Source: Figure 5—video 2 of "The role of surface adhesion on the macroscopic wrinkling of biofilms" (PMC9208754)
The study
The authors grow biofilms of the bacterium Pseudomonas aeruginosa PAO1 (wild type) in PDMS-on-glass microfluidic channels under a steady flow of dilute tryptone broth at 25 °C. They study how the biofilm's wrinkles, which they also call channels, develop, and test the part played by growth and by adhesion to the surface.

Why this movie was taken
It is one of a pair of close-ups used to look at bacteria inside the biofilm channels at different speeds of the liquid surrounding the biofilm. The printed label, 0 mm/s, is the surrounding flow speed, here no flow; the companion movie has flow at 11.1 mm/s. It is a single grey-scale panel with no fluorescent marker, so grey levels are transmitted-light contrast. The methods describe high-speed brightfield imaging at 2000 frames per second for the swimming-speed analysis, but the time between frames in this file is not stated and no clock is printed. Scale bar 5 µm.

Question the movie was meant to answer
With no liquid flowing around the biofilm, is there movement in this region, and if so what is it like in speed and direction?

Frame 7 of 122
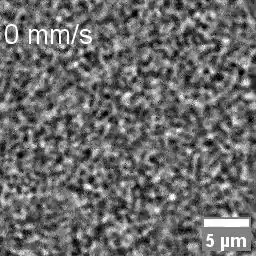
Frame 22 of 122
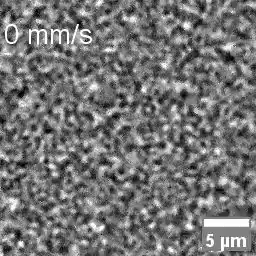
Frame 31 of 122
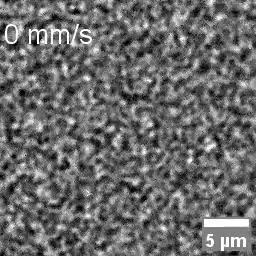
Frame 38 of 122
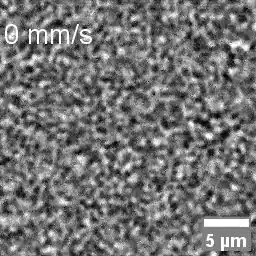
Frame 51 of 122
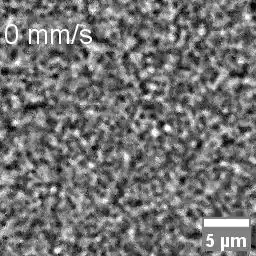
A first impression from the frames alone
Bacteria are rearranged faster in the middle of the region than along both flanks. Frames: correlation with the next frame averages about 0.17 in the middle and 0.32-0.37 on the flanks. The order holds in every frame-to-frame comparison although all parts look equally grainy. The same zoning was noted in the 11.1 mm/s companion. Camera noise alone should renew every part equally. Inference: this could be a mobility profile across a wrinkle channel, with freer cells in the core and cells slowed by matrix or wall at the margins. Established: in other P. aeruginosa biofilms, swimming cells occupy a Psl-poor cavity inside an immobile Psl-rich wall (PMC2654510). Differences in depth, focus or layer thickness could give the same result.

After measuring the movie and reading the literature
Biofilm motion slower at close-up's sides
In a close-up of a Pseudomonas biofilm channel, bacteria rearrange about twice as fast in the middle as along the sides, where the image looks like a mix of equally fast bacteria and a slower layer; whether the sides are the channel's walls is not shown.

The biofilm buckles into hollow channels filled with swimming bacteria. The first reader saw the grain of a no-flow close-up renewed faster in the middle than at the sides.

What is missing comes first. The close-up shows no wall, its position is unknown, and no focal series, stage move or tracer exists here. In the wide movie, a channel mask drawn from bright-field darkness, independent of motion, shows almost no gradient (lag-2 correlation 0.44 to 0.43). A channel-wide mobility profile is therefore not established.

The observation itself holds. Neighbouring frames correlate at 0.35 on the left and 0.28 on the right, against 0.15 at centre and 0.10 in the core. The lag2/lag1 ratio, unaffected by white noise, also differs (0.54 and 0.42 against 0.27 and 0.22), with contrast and spectrum matched. Narrow strips keep the order in 97.5% and 90.8% of 119 frame pairs; wide thirds in 65%. The top edge and a diagonal ridge are slow too. Encoding uniform synthetic speckle does not produce the effect.

The flow companion has the same map (r=0.90), probably the same spot. In the one wide field, the edge of the active region is slower than its inside in 27 of 27 tiles, also after amplitude matching, though this margin was defined by activity.

What are the slow sides? If every cell swam slower, the core's decay stretched in time should fit. It does not fit well: core dynamics plus a slow component does better in 4 of 4 flank curves (rms about 0.01 against 0.03-0.06, with one more parameter). So fast swimmers seem present at the sides too, overlapped by something slow but still renewing. One layer of sessile biofilm is too weak to explain the outer 3 um of the wide-field margin, predicting 0.38-0.39 against 0.54-0.62 seen, but a more restless wall layer or wall-near cells could. Channels are arched (Figure 2c), so projection is expected. The cause is inferred, not seen, and a fixed optical effect is not excluded.

The paper maps activity inside channels (Figure 5a); by eye its map has paler rims, but no profile is described. Swimming cells within an immobile wall are known for PAO1 microcolonies (PMC2654510), and free PAO1 speeds up near a clean wall (PMC7820011). What remains new is small: an intermediate, still-moving zone. Real observation, modest interest, mechanism open.

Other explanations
1. Every cell at the margin swims slower (matrix or wall drag), about 15%. For: longer correlation time in all low spatial-frequency bands. Against: uniform time-stretch fits worse in 4 of 4 curves; free PAO1 speeds up near a clean wall.
2. Pure projection over sessile biofilm as seen between channels, about 10%. For: arched channels (Figure 2c). Against: the slow variance needed at the margin is 3.1-6.3 times that of the sessile region within 3 um; one sessile layer predicts C2 of 0.39 and 0.38 against 0.62 and 0.54 seen. At 6-8 um prediction equals observation (0.366), so an inner gradient there needs nothing more. A wall layer with more motion than the sessile region is not excluded and merges with the best explanation.
3. Fixed optical or focus effect, about 12%. For: same map in both close-ups, three edges affected. Against: matched spectra, irregular interior ridge, no image-edge effect in the wide movie. The moved-stage test cannot be run here.
4. Compression or border artefact, about 3%. Uniform synthetic speckle in 12 encodings gave left-minus-core differences of at most about 0.04, against 0.25 real; no block steps.
5. Camera noise: excluded as sole cause by lag2/lag1.

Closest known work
PMC9208754 (source, opened): same correlation-map idea, active channels versus inactive biofilm; no profile within a channel.
PMC2654510 (opened), the nearest other paper: PAO1 microcolonies with swimming cells in a Psl-poor cavity inside an immobile Psl-rich wall. Same: mobile core, less mobile surround. Differs: microcolonies, a still wall; here the sides still renew fully.
PMC7820011 (opened): free PAO1 swims faster within 5 um of a wall (39.3 versus 23.9 um/s in bulk), opposite to a simple wall slowing.
PMC9273218 (opened): Bacillus swimmers in a host biofilm, with a model of speed depending on local biofilm density. Same: spatially varying motility in biofilm. Differs: other species, tracked cells, no channel.
Left as new: only a zone of intermediate, still-renewing motion beside a fast core in PAO1 wrinkle channels.

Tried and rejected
Went against my reading: bright-field dark-region masks gave almost no gradient (C2 0.44 to 0.43, or 0.46 to 0.42); distance from bright ridges gave a weak one (0.486 to 0.406); with a stricter activity threshold the gradient shrank (at sd 4.5-5.2, 0.433 to 0.356 by 5-8 um); uniform slowing fits poorly; wide thirds hold in only 65%; top edge also slow. Also done: codec simulation; macroblock alignment, shared frames and static pattern between close-ups, all absent; drift, absent in flanks. The wide movie's bright border in the first map was a frame-edge artefact, cropped out. One script failed and was rerun.

